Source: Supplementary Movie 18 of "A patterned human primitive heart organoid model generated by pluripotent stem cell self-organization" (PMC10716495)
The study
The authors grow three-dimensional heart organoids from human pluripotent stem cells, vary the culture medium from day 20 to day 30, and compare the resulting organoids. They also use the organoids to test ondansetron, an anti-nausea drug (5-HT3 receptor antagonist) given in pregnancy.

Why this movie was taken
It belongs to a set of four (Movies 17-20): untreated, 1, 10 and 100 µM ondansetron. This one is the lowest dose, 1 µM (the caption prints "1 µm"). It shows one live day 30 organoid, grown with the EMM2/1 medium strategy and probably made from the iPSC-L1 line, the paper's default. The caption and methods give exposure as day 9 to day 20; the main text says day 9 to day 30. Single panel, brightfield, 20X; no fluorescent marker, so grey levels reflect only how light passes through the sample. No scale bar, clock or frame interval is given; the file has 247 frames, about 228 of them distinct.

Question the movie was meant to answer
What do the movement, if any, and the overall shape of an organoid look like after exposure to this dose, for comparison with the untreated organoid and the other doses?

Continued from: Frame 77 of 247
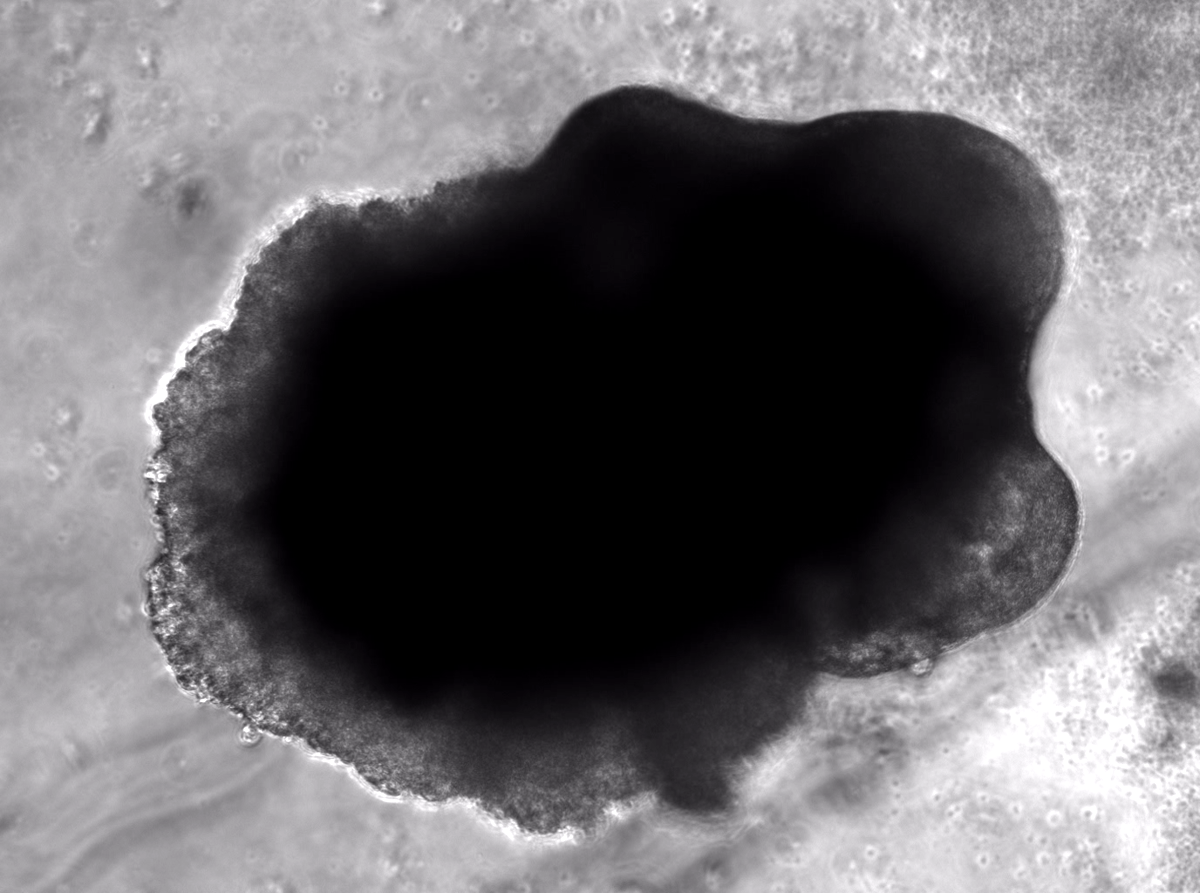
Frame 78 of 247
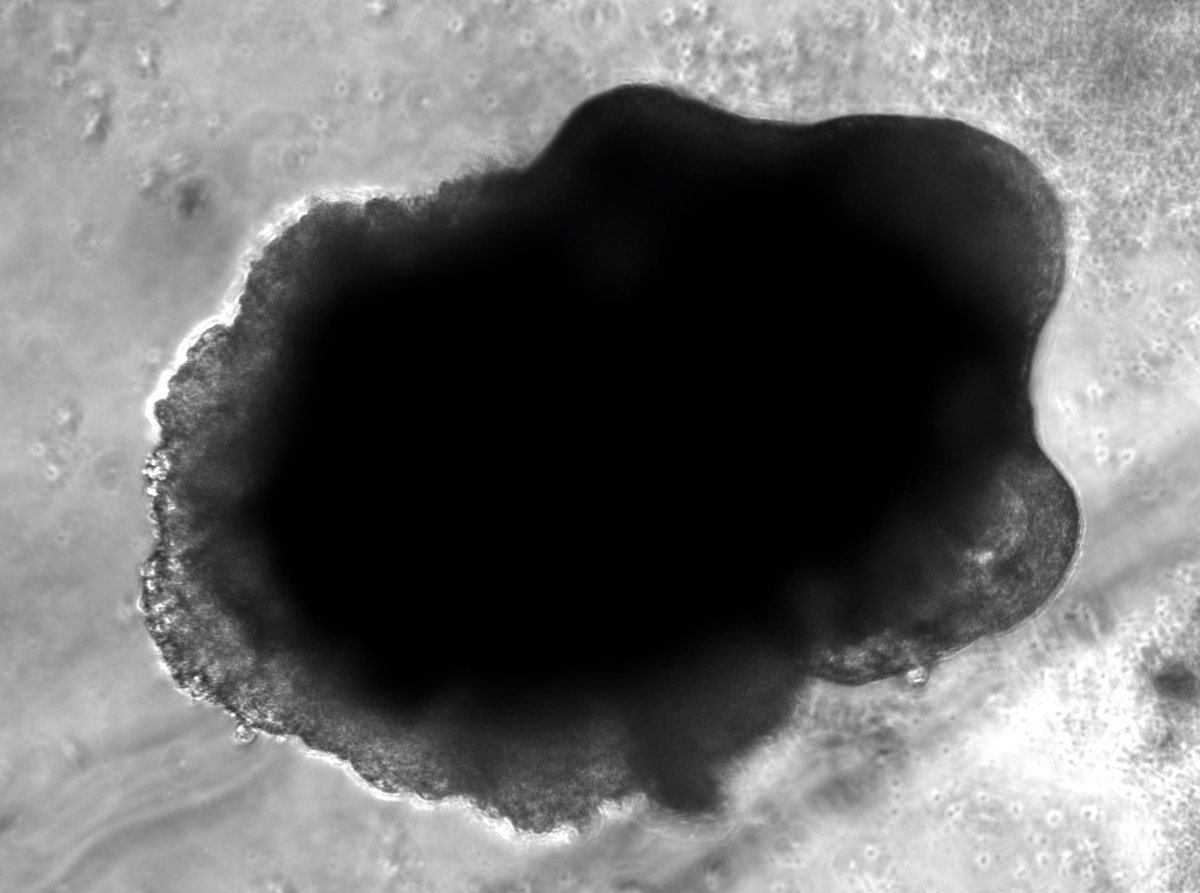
The organoid fires its next beat. Between two frames its tissue goes from nearly still to clearly displaced: the cell or small cluster on the translucent lobe's lower border swings outward, the ragged rim also moves outward, the smooth lobe above dips toward the core, and the dark projection beside the translucent lobe shifts toward the rim. Coupled cardiomyocytes have probably just been activated together, with calcium release shortening muscle hidden in the core.

This onset comes about 16 frames after the last and 15 after the one before, so the rhythm is fairly regular, as one dominant pacemaker would produce.

The border again moves the same way round, so turning dominates. Turning is not the whole of it: the translucent lobe's outer edge and the ragged rim, on opposite sides, both move outward, the lobe's edge about half as far, and the lobe's interior shifts less than its lower border. The tissue is therefore also changing shape slightly, probably because shortening muscle pushes nearly incompressible tissue aside. Whether this is peak contraction is not yet clear.

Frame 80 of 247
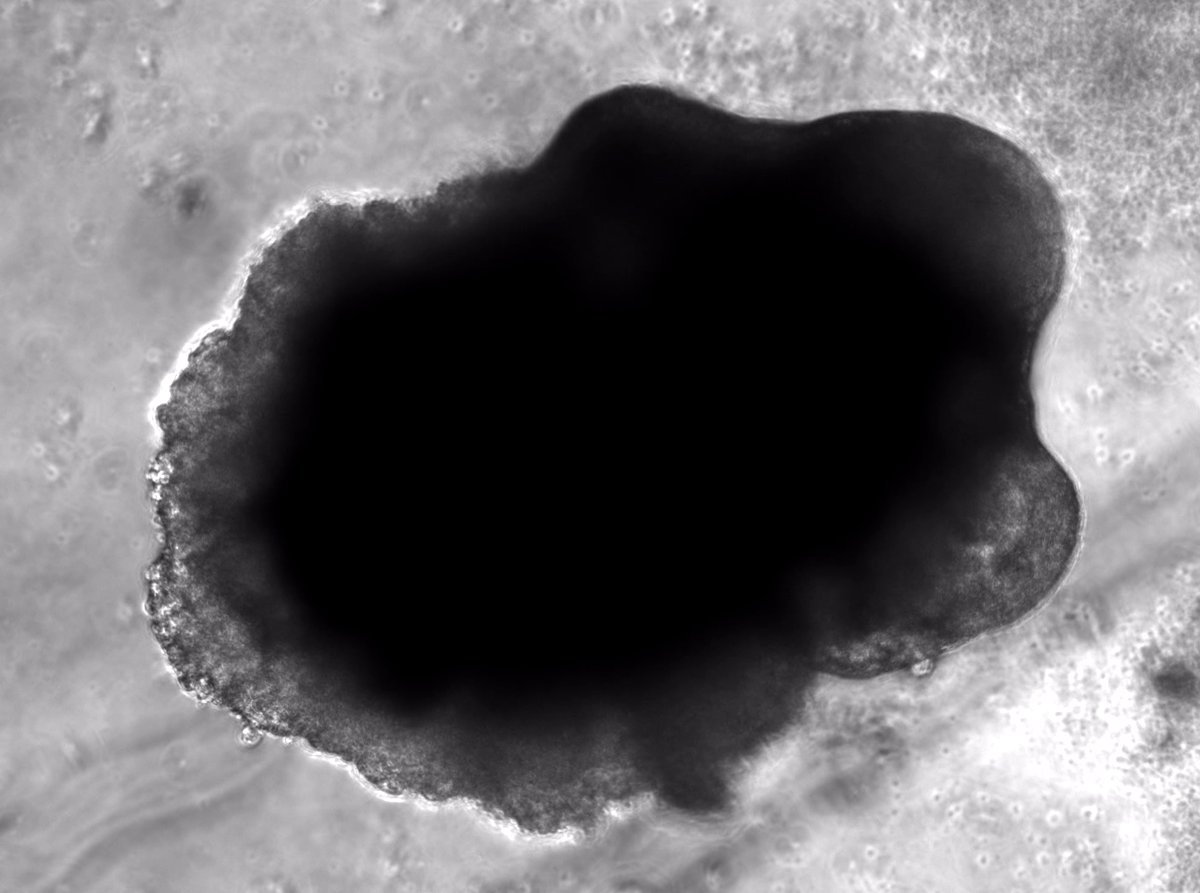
The organoid is relaxing, so the large displacement at frame 78 was already near peak contraction. The cell or small cluster on the translucent lobe's lower border is about halfway back toward the core at 79 and almost at rest by 80. By then the ragged rim has drawn inward, the smooth lobe above has risen and the dark projection has moved toward the translucent lobe.

Calcium is probably being pumped back into the sarcoplasmic reticulum, releasing cross-bridges and letting the stretched tissue recoil. Most of the return takes only two frames, so force probably falls promptly after the peak.

This return comes 15 frames after the return at 65 and follows the same directions, so the beat is stereotyped and its timing steady. The onset gap of 16 frames is then probably a sampling effect.

The translucent lobe's outer edge again lags, keeping well over half of its small outward bulge at 80. Its streaked texture at 79 fits tissue in rapid motion and perhaps shifting in depth too. Contraction shows no obvious lengthening between beats, but motion cannot reveal repolarisation.

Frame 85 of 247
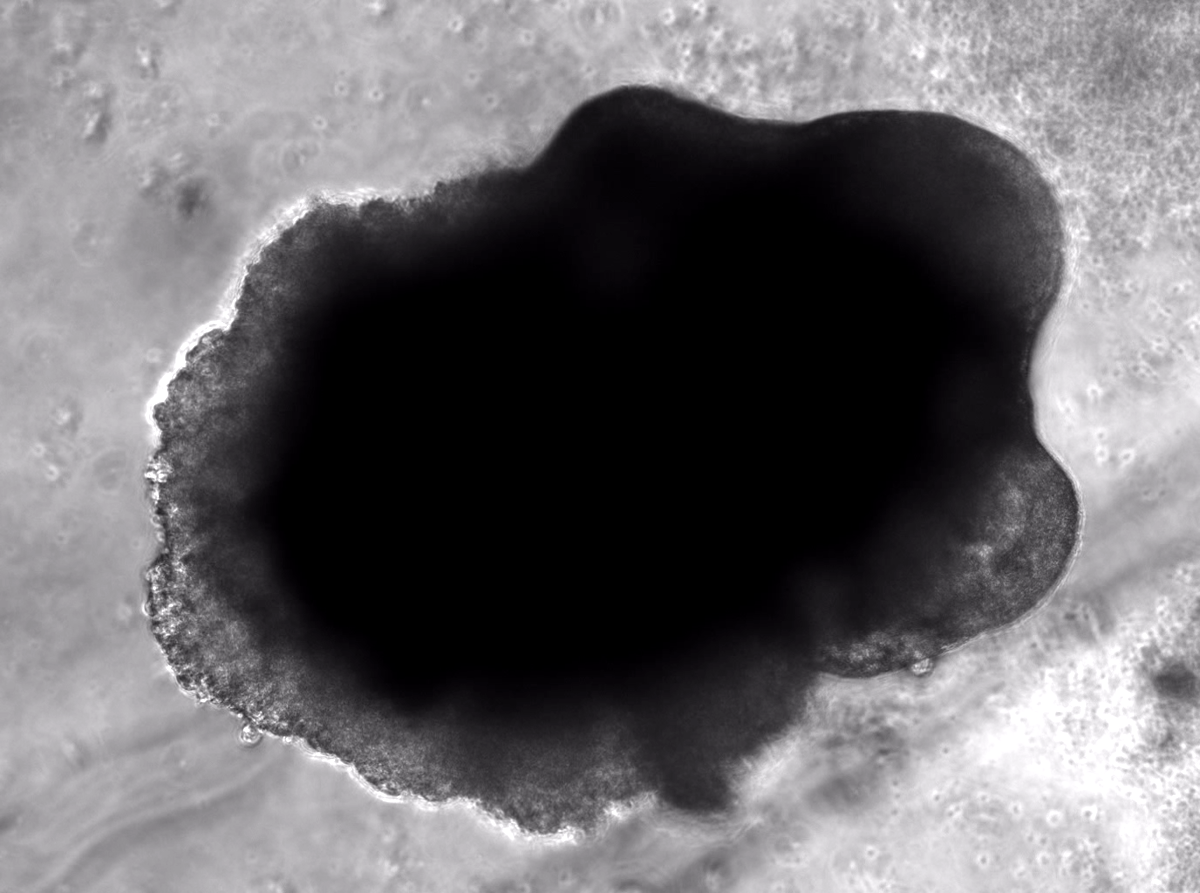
The organoid completes relaxation and enters diastole again. The ragged rim, slightly past its resting place at 80 and 81, eases outward by 82, while the translucent lobe's outer edge finishes sinking inward over about three frames after 80. Both then hold through 85, while the cell or small cluster on the lobe's lower border has essentially stopped moving.

This repeats the settling seen after the beat that ended at 65, in the same directions and at the same point in the cycle, so it is part of each beat's mechanics. The rim probably overshoots slightly and returns as elastic tissue does once cross-bridges detach. The lobe's edge shows no overshoot; its slow tail fits either a region whose muscle relaxes late or softer, more viscous tissue, and brightfield cannot tell these apart.

With cytosolic calcium presumably low again, the pacemaking cells are probably depolarising toward threshold. No extra twitch interrupts the pause so far, and at this rhythm the next onset should fall near frame 93.

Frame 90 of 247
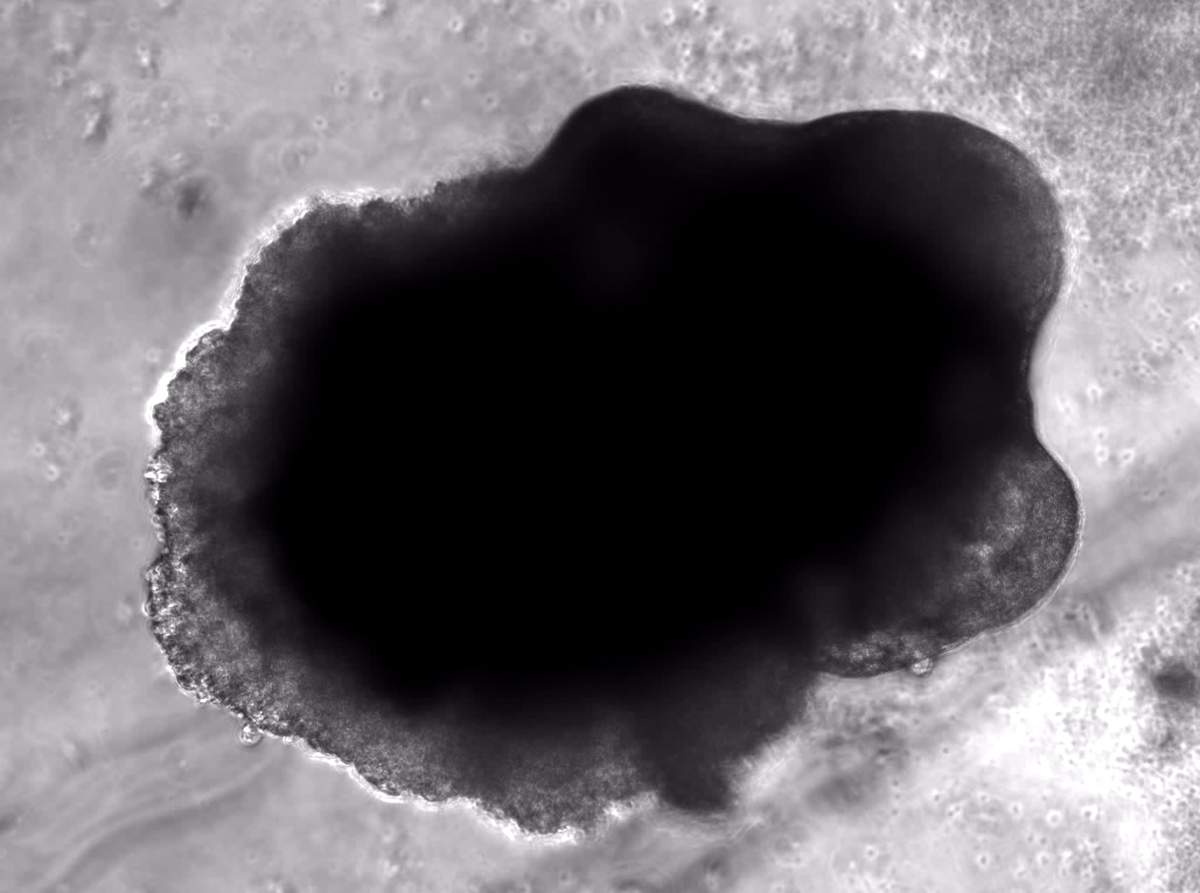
The organoid stays in diastole: from frame 85 to 90 the ragged rim, the translucent lobe's edge and interior texture, the cell or small cluster on its lower border and the dark projection all hold the same positions, with no twitch and no drift.

Stillness this late in the cycle means the settling after recoil is over and any remaining active tension is steady or negligible. That leaves little room for a region that relaxes slowly, at least near the visible edges. Probably only the membrane voltage is changing, as pacemaking cells creep toward threshold without producing force that brightfield could show.

The pause has also passed without a premature or after-contraction, as it did in the previous cycle, though small calcium releases too weak to move the wall would go unseen. An onset around frame 93 would again support a single steady pacemaker.

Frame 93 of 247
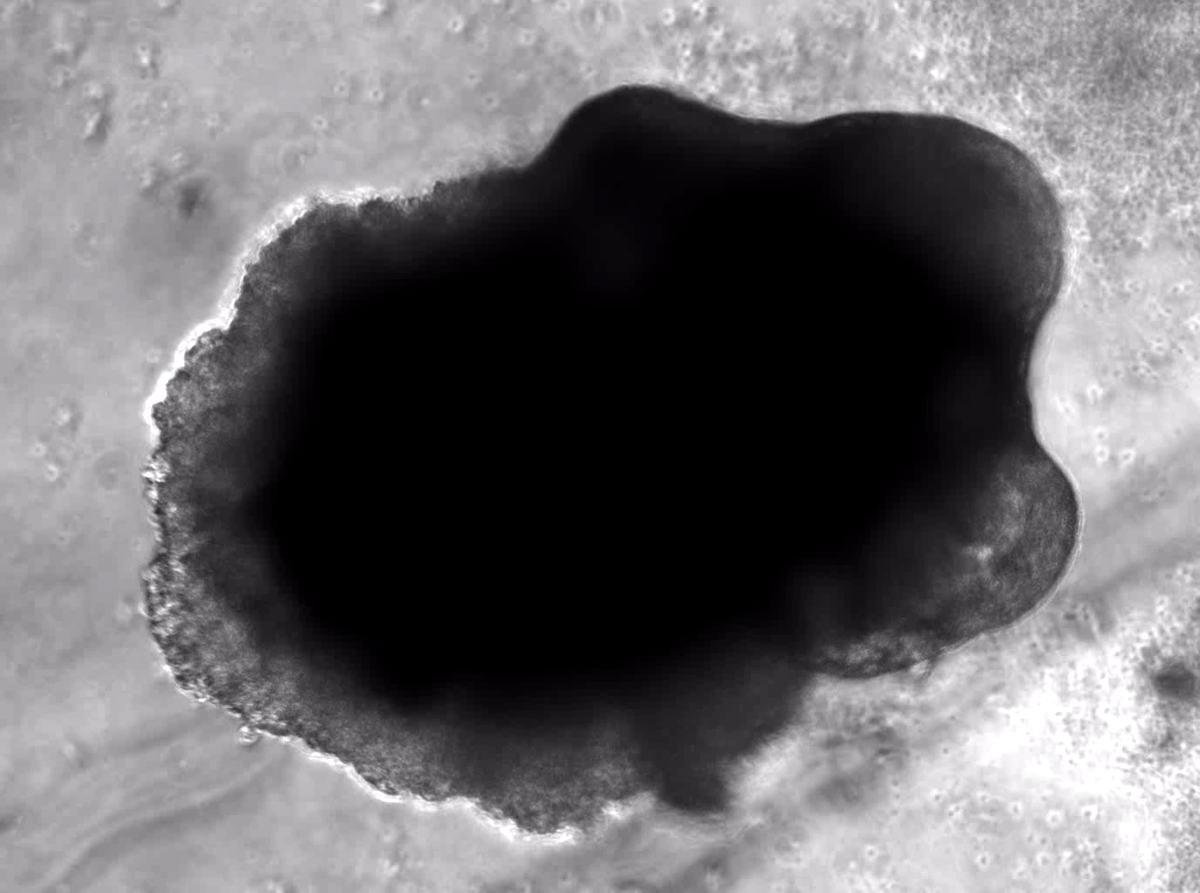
The organoid fires its next beat on schedule. Its tissue stays in diastole through frames 91 and 92, then at 93 the cell or small cluster on the translucent lobe's lower border smears outward, the ragged rim moves slightly outward and the smooth lobe above dips toward the core. Coupled cardiomyocytes are probably early in shortening, just after their calcium release. The smear means the tissue is moving fast within one exposure, as at frames 47 and 62, whereas frame 78 probably caught the beat nearer its peak.

Successive onsets are now 15, 16 and 15 frames apart, and this one was predicted, which strengthens the case for one dominant pacemaker. Opposite sides of the organoid begin moving in the same frame. That fits activation crossing the muscle within about one frame, but passive pulling by muscle in the core could look the same, so conduction speed cannot be read from this.

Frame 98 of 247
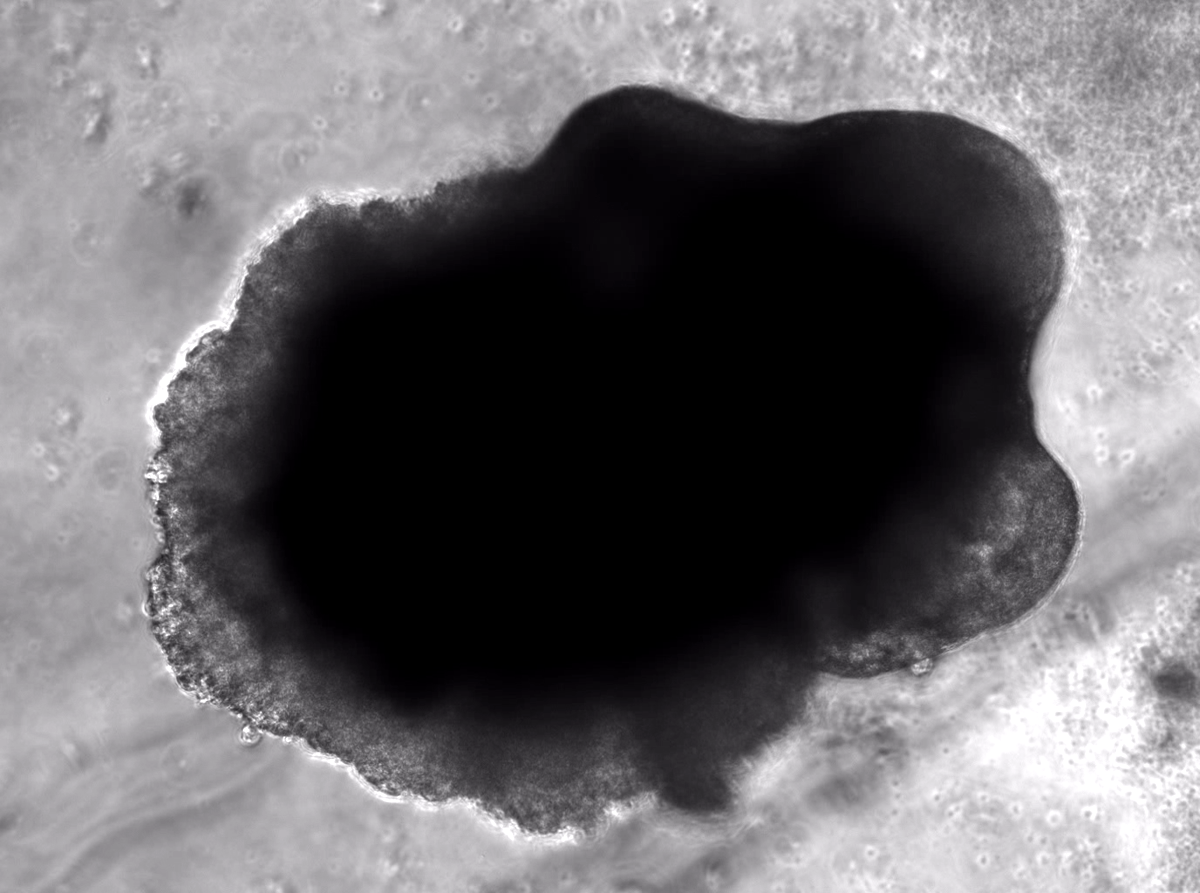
The organoid completes the beat and drops back into diastole. The cell or small cluster on the translucent lobe's lower border, smeared in mid-swing at frame 93, is sharp and farthest from the core at 94, is already more than halfway back at 95 and near rest by 96. It then holds still through 98, with the smooth lobe above raised again and the ragged rim drawn back inward.

This follows the same sequence as the beat of frames 62 to 65: fast shortening, a peak no longer than about a frame, and rapid recoil. The largest swing caught here is somewhat smaller, probably because 94 fell just past the true peak rather than because the muscle weakened. Cardiomyocytes probably load and clear calcium similarly each cycle, with no obvious prolongation.

Returns now fall at 49, 65, 80 and 96, and onsets at 47, 62, 78 and 93. The 15- and 16-frame gaps are most simply a steady period near 15.5 frames, sampled coarsely. Visible contraction fills about a fifth of it, leaving long refilling and recovery time, though how 1 µM ondansetron affects this needs the untreated organoid.

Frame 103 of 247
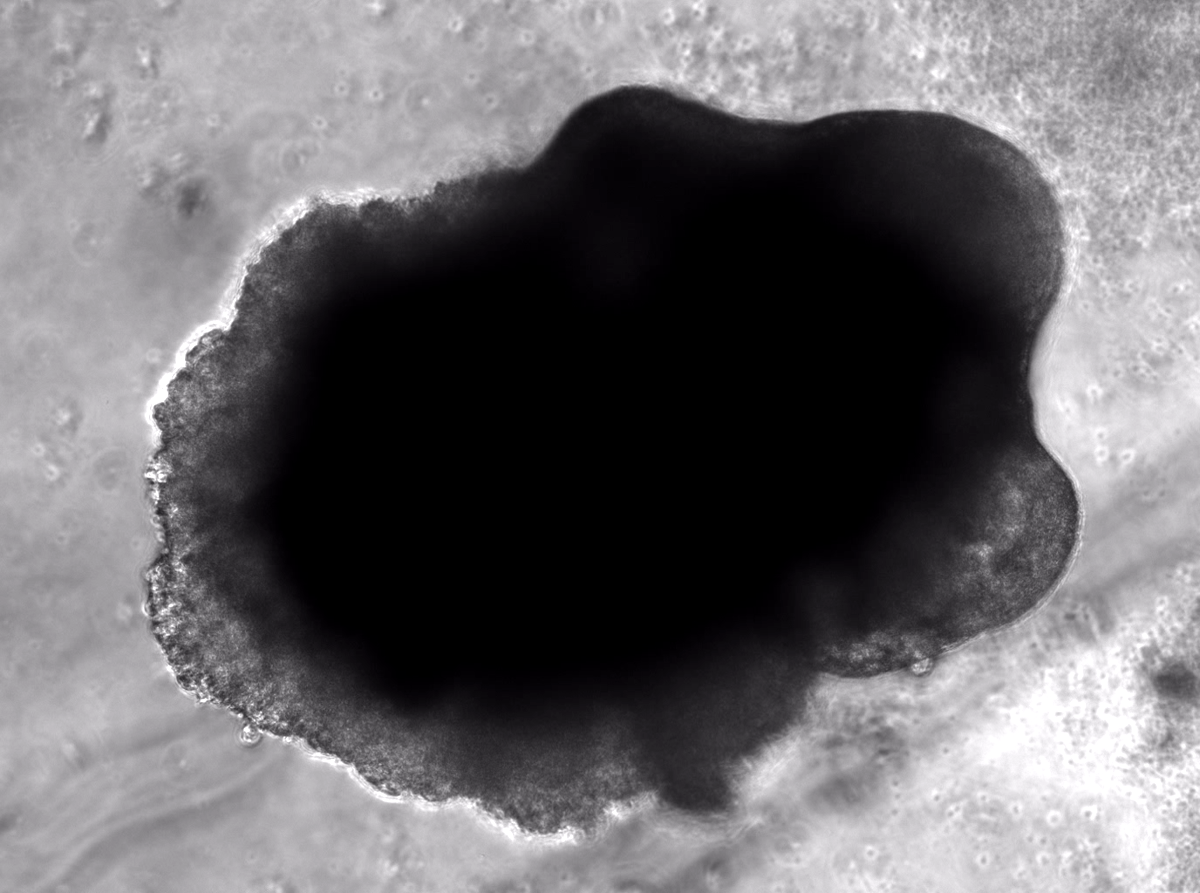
The organoid remains in diastole. The ragged rim, the translucent lobe and the cell or small cluster on its lower border hold the same positions from frame 98 to 103, with no twitch or drift.

The small settling after recoil is not visible here, so it was probably already over by 98, within two frames of the return at 96. That matches its timing in earlier cycles and suggests the tissue is well damped and near mechanical equilibrium for most of the pause. Cardiomyocytes near the visible edges are probably making no changing force while their calcium stores recover and pacemaking cells depolarise toward threshold.

The ragged rim also shows no cell detaching or ruffling. The idea of shedding therefore gains no support, though so brief an interval could not exclude a slow process. With a period near 15.5 frames, the next onset should fall around frame 108 or 109; an earlier one would be a premature beat.

